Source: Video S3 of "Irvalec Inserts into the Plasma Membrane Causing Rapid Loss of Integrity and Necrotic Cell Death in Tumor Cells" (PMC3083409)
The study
The authors treat cultured human tumor cells with Irvalec, a synthetic cyclodepsipeptide derived from a marine natural product, and use microscopy, calcium imaging, electrical recordings and viability tests to study how it acts on cells.

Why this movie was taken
It is part of the tests of plasma membrane integrity. A549 cells (human lung cancer line) are exposed to 10 µM Irvalec with propidium iodide (PI) in the medium. PI (red) is normally kept out by an intact plasma membrane; if it gets in, it binds nucleic acids and stains the nucleus. Blue marks nuclei; it is probably Hoechst 33342, which is in the reagent list, but the caption does not name it. The grey background appears to be a transmitted-light image. Single panel, no untreated control in the frame. The printed clock runs from 0 to 120 sec over 25 frames, about 5 s apart if evenly spaced. The exact moment of drug addition relative to 0 sec is not stated. No scale bar is shown.

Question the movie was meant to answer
Does PI staining of the cells change during exposure to Irvalec, and if so, when, where and in how many cells?

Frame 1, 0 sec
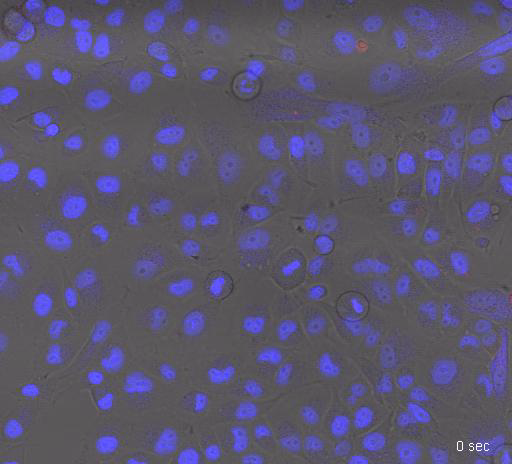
These A549 lung carcinoma cells form a nearly continuous, flat epithelial sheet, each cell bounded by a lipid bilayer that keeps ion gradients in and charged solutes out. Propidium is one such solute: a doubly charged cation that an intact membrane excludes and that becomes strongly fluorescent only once it binds DNA or RNA. The nuclear dye, probably Hoechst, crosses living membranes, so it marks nuclei whether or not the barrier holds. The experiment asks whether Irvalec breaches that barrier, and how quickly; a breach would also be expected to let ions leak and the cell's volume control fail.

At clock zero the barrier is holding in essentially every cell. Nuclei carry DNA dye but no evident PI, and the few faint PI specks lie outside nuclei, probably on debris or remnants of dead cells. The population looks healthy and proliferating: interphase nuclei are smooth, with dark nucleoli where DNA is sparse, and at least three rounded cells hold their chromosomes in compact metaphase-like plates. Those mitotic cells exclude PI too, although they have no nuclear envelope, so the plasma membrane alone keeps the dye from their chromosomes. With no untreated control and no stated time of drug addition, this frame is the only baseline.

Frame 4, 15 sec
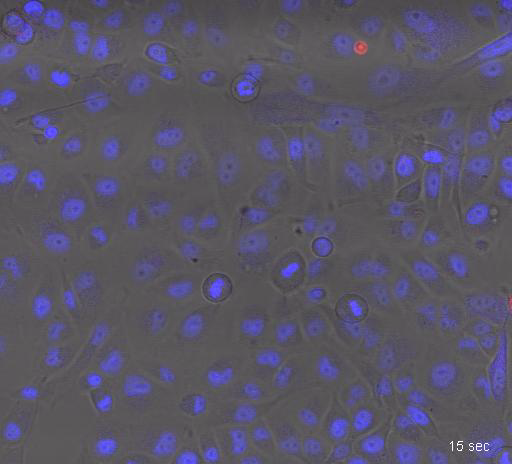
The plasma membrane barrier still holds against PI 15 s into the record. Interphase nuclei across the sheet carry only the DNA dye, and the chromosomes of the rounded mitotic cells, which have no nuclear envelope to shield them, remain PI-negative too. This does not rule out earlier damage: a lesion passing only small ions could already be depolarising cells without admitting propidium, and PI that has just entered needs time to accumulate on DNA before it shows.

The one clear PI gain is in a small round body beside an intact, PI-free nucleus. It was already faintly stained at the start, so it is probably a remnant of a dead cell rather than a first responder to Irvalec. Flat nuclei dim while the tall mitotic cells and many cell borders sharpen, mostly within the first 5 s; a focus shift toward higher planes would explain this and could also brighten that body, so I would not yet read the sharper borders as cell swelling.

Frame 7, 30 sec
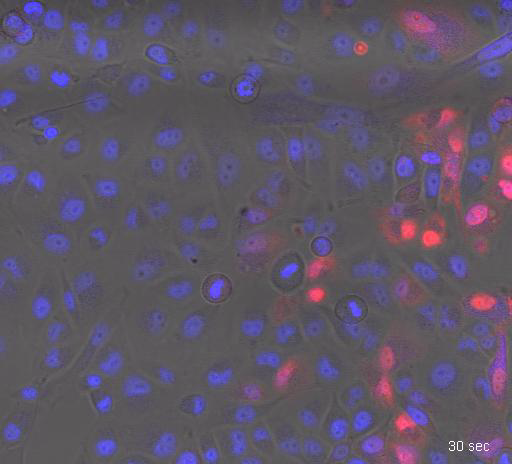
The plasma membrane barrier now fails cell by cell: by 30 s about twenty cells have taken up PI. At 20 s a few cells show faint dye, including along the thin process of an elongated cell, and within another 5-10 s several nuclei stain intensely. Cytoplasmic haze beside the nuclei fits PI diffusing in and binding RNA as well as accumulating on DNA. Such rapid loading points to substantial membrane lesions rather than slow endocytosis, though PI cannot reveal their structure.

Strongly loaded cells directly border cells with PI-free nuclei, so each cell loses its own barrier. Uptake begins on one side and reaches the middle of the sheet, while the far side still excludes dye; drug arriving from that side is a plausible guess. Metaphase chromosomes remain essentially PI-free, although one mitotic cell's cytoplasm may be tinted. Most leaky cells are still in place with recognisable outlines, but two of the earliest leakers already have granular cytoplasm and a curved, bulging rim of PI haze. Some swelling may therefore accompany uptake; clear bulges without dye would be hard to see here.

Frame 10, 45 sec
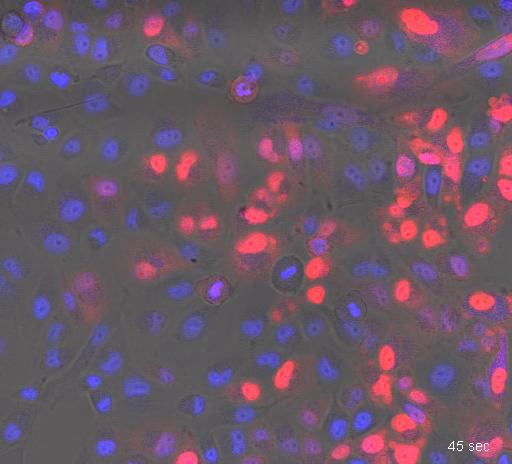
Barrier failure spreads through the A549 sheet, and PI-positive nuclei more than triple in 15 s, to over a third of those in view. It advances toward the side that excluded dye at 30 s, though scattered cells leak ahead of intact ones and several PI-free nuclei persist deep in the affected region. That patchiness fits drug arriving as a gradient plus cell-to-cell differences in when each membrane gives way.

Once a cell leaks, loading is fast: two neighbouring interphase cells go from PI-free at 30 s to faint at 35 s and intense at 40 s. In several cells cytoplasmic haze precedes strong nuclear staining, as expected if dye crosses the cytoplasm before concentrating on DNA.

Mitosis gives no protection. The cell whose cytoplasm looked tinted now has PI on its chromosomes and a less crisp, irregular outline, and a second mitotic cell is loading; two others stay essentially PI-free. The haze in early leakers resolves into rounded, PI-filled protrusions by 40 s, probably blebs from failing volume control or a detaching cortex. PI shows a bleb only once the cell leaks, so the true order of blebbing and dye entry stays open.

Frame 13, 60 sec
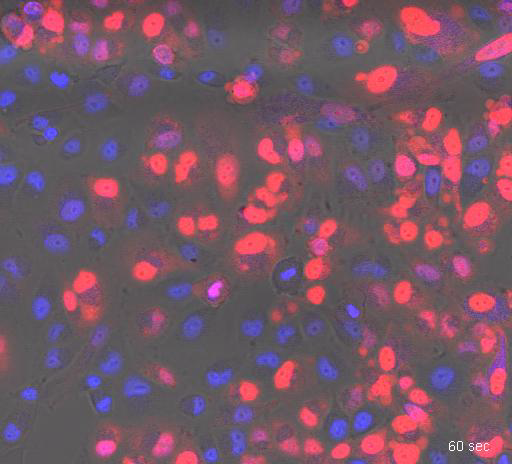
The leaky A549 cells are now mostly filling up, while fresh breaches continue at a slower relative pace, bringing PI-positive nuclei to a little over half. Many nuclei faintly stained at 45 s reach intense PI by 55-60 s, whereas cells already bright change little, as expected if binding sites or the detector are saturating.

Loading rates differ widely. Some nuclei go from a tint to full stain within 10 s, while others in the middle of the sheet stay barely tinted over the same interval, so lesion number or size probably varies between cells. The two loading mitotic cells show this too: one fills strongly and its surface becomes knobbly, probably by blebbing, while the other's metaphase chromosomes gain PI more gradually. The other two carry at most a trace of PI, yet both change shape: one pushes out small buds from its edge, and the other loses its smooth circle for a faint bulge beside the chromosomes. Their volume or cortex may already be failing at lesions that admit little propidium.

New uptake appears in the corners and at the edge of the late side, beyond many intact cells. This weakens my idea of a single advancing drug front: uneven delivery or intrinsic cell differences must contribute. Several PI-free nuclei persist among the earliest leakers, so failure is not contagious between neighbours.

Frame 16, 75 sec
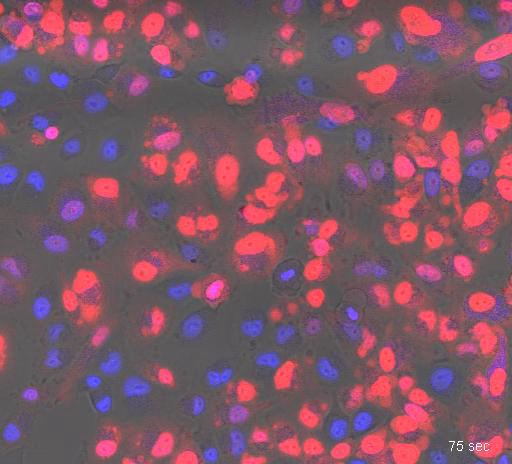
Barrier failure now reaches well into the late side of the A549 sheet, where several interphase nuclei that looked PI-free or nearly so at 60 s have taken on a tint by 70 s. One cell there gives way abruptly: its small, compact nucleus excludes PI at 65 s, is clearly stained at 70 s and strongly stained at 75 s, with dye in a rounded body of cytoplasm beside it, while the nucleus touching it stays PI-free. That speed suggests a large or sudden lesion; the slowly tinting nuclei probably have fewer or smaller ones.

Cells that were already leaking keep filling, including an elongated cell with PI along its process. The two breached mitotic cells load further, and the knobbly one now carries larger, PI-filled bulges. In one of the other two, the faint bulge beside the chromosomes rounds up into a clear, balloon-like outline. Its chromosomes gain a weak trace of PI over the same interval, so the balloon and a very small leak develop together; water following small ions through tiny lesions is a plausible cause. The other still has surface buds and even less PI on its chromosomes. Some intact nuclei still persist among the earliest leakers.

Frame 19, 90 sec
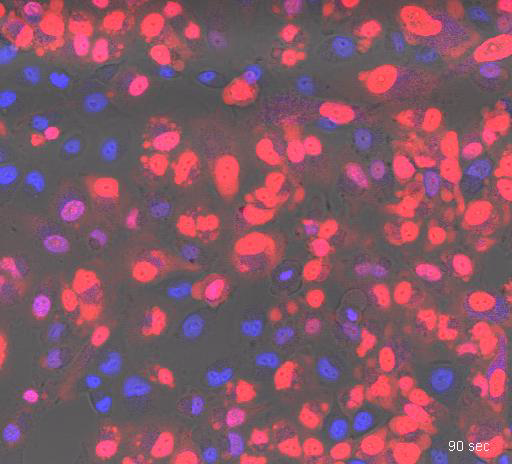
The A549 cells now mostly fill through breaches that already exist, while a smaller number of membranes newly give way. On the late side, nuclei that were only tinted at 75 s gain PI steadily, and two small ones there become strongly stained by 90 s. One neighbour goes from nearly PI-free to clearly stained over the same 15 s, and a few other nuclei take on a first tint.

Several partly stained nuclei in and beside the early-leaking region load much more slowly, gaining roughly a sixth to a third of full stain in these 15 s, and one or two of the faintest hardly change. Small or few lesions would explain this. Partial repair could also slow entry, but PI cannot show resealing because dye already bound stays put.

The knobbly mitotic cell becomes rounder and smoother as its separate bulges merge into a broader outline, probably through further swelling after the cortex lost its grip. The other breached mitotic cell gains more cytoplasmic PI. The two least leaky mitotic cells carry only weak PI on their chromosomes, yet both are reshaped: one keeps its balloon, and the other's buds widen into a clear, pale shell around a shrinking dense cytoplasm. Membrane expansion therefore outpaces propidium loading in both. Groups of interphase cells also remain intact.

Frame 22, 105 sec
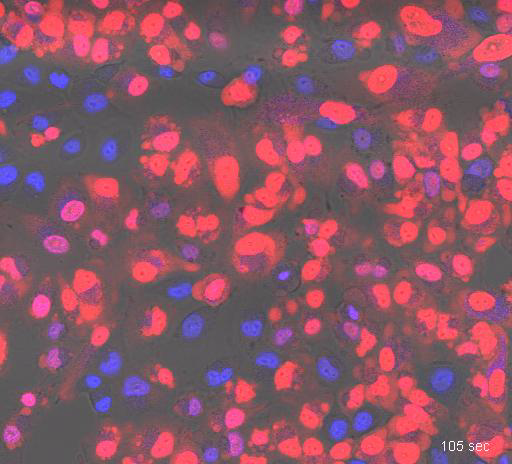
The leaky A549 cells keep loading through existing breaches, and few membranes newly fail. On the late side, several half-stained nuclei reach strong PI by 100-105 s, and a small round nucleus in the middle of the sheet also fills. A neighbour with modest PI at 90 s is now more strongly tinted. In some filling nuclei, PI picks out inner spots that fit nucleoli, as expected because propidium binds their RNA as well as DNA.

The mitotic cell with the balloon-like outline is now leaking more: PI haze inside the balloon, which had been only faintly above its surroundings, climbs from about 95 s, and its chromosomes gain dye at the same time, to about a third of full stain. The balloon and chromosomes thus load together, so an already swollen cell seems to have become more permeable. The other slow mitotic cell sits inside a wide, clear outline with its dense cytoplasm shrunken; its chromosomes carry weak PI and form a visibly shorter mass, which could reflect ionic compaction or a tilt of the plate.

A cluster of interphase cells on the late side and scattered cells elsewhere remain PI-free. They may have received less drug, resist it better, or carry lesions too small for propidium. In other tumour cells, low glycosylceramide keeps this drug off the membrane and prevents dye entry (PMC4608773), so lipid differences are one possible cause.

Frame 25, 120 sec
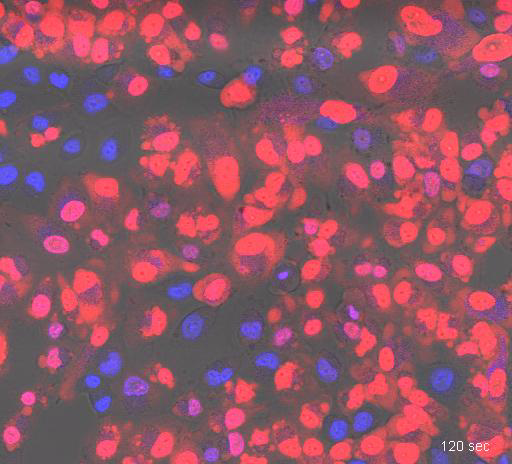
Irvalec-exposed A549 cells are still losing their barrier at 120 s, although most of the change is filling through older breaches. A half-tinted nucleus near the upper edge and a small round one among the early leakers reach strong PI. A mostly intact nucleus on the late side deepens a faint tint in small inner spots, probably nucleoli.

The mitotic cell with the balloon now clearly leaks: its chromosomes nearly double their PI in 15 s, to more than half of full stain, as the haze beside them also rises. The last mitotic cell, enclosed by a wide clear outline, has a compact chromosome mass with weak but definite PI. Both cells swelled or blebbed while dye entry was slight, which fits lesions that pass ions and water far more easily than propidium, though it does not show that swelling came first.

Near the upper edge, a strongly loaded cell and its barely tinted neighbour slide together by about one nuclear diameter, mostly at 105-120 s, while the surrounding cells stay put. The neighbour gains its first clear PI spots as it moves. Local loss of adhesion, with the pair still attached to each other, would explain this.

About four-fifths of nuclei have taken up PI within two minutes, yet the late-side cluster and scattered cells still exclude it. Such rapid uptake fits direct membrane permeabilisation better than slow secondary death, and in other tumour cells the drug does insert into the membrane (PMC4608773), but without a control this movie alone cannot establish the mechanism.

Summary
A549 cells depend on an intact plasma membrane to keep ions balanced and propidium out. At 0 and 15 s the barrier holds in essentially every cell, including rounded mitotic cells that have no nuclear envelope. PI entry starts at about 20 s. By 30 s around twenty cells are stained, mostly on one side and in the middle of the sheet. PI-positive nuclei then rise to over a third at 45 s and over half at 60 s, and more slowly to about four-fifths at 120 s, as late-side cells fill and fewer membranes newly fail.

Once a barrier gives way, PI often appears in the cytoplasm before concentrating on nuclear DNA, with nucleolar spots probably reflecting RNA binding. Some nuclei load within 5-10 s and others over tens of seconds, probably because lesions differ in number or size. From about 40 s many leaky cells carry PI-filled bulges, consistent with failing volume control or loosened cortex. The two mitotic cells that admit dye most slowly also bud or balloon, from 50-60 s, while holding only a trace of PI. Intact cells persist beside leaky ones throughout, so each cell fails separately.

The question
Yes, PI staining rises strongly during the recording. The 0 and 15 s frames show PI-free nuclei, uptake is first visible at about 20 s, and it is unmistakable at 30 s. It spreads unevenly across the sheet by 60 s: half the nuclei on the early side are stained by about 35 s, but on the late side only by 75-80 s. A late-side cluster and scattered cells still exclude dye at 120 s. PI appears in nuclei, cytoplasm and bulges.

The movie answers when, where and roughly how many clearly; touching nuclei make the fractions approximate. It only partly ties the change to Irvalec: there is no untreated control, and the true delay is unknown because drug addition is not timed. A companion movie helps: A549 cells given 5 µM Irvalec steadily become PI-positive, whereas almost none do when zinc is also present, so PI and imaging alone are unlikely to be the cause. Another shows preloaded calcein vanishing from single A549 cells at scattered times over minutes, which supports cell-by-cell failure. None of this reveals the type of lesion.

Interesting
1. Two mitotic cells change shape while PI is still slight. One bulges by about 60 s and has a clear balloon by 75 s; its chromosomes hold only a trace of PI until about 90 s, then reach more than half of full stain by 120 s. The other buds at 50-60 s and ends inside a wide clear shell with weak PI. Lesions may pass ions and water far more easily than propidium. Confidence is moderate that swelling outpaces dye entry and low that it comes first, because weak PI and the first bulges appear at about the same time and focus may have shifted. Test: image volume, a calcium or voltage dye and PI together in three dimensions, with and without an osmotic protectant.

2. Neighbouring cells differ sharply in whether and how fast they load. The difference is clear; its cause is not. Drug delivery, repair or membrane composition could explain it; in other tumour lines, loss of glycosylceramides prevents the drug from permeabilising cells (PMC4608773). Test: follow labelled Irvalec and PI in single cells under uniform flow, then remove calcium or change glycosylceramide levels.

3. Between 105 and 120 s a strongly loaded cell near the upper edge and its barely stained neighbour slide together by about one nuclear diameter. Local loss of substrate adhesion with the cell-cell contact kept is possible, but confidence is low because fluid motion could also move them. Test: image focal adhesions and E-cadherin live, with a vehicle control under the same flow.

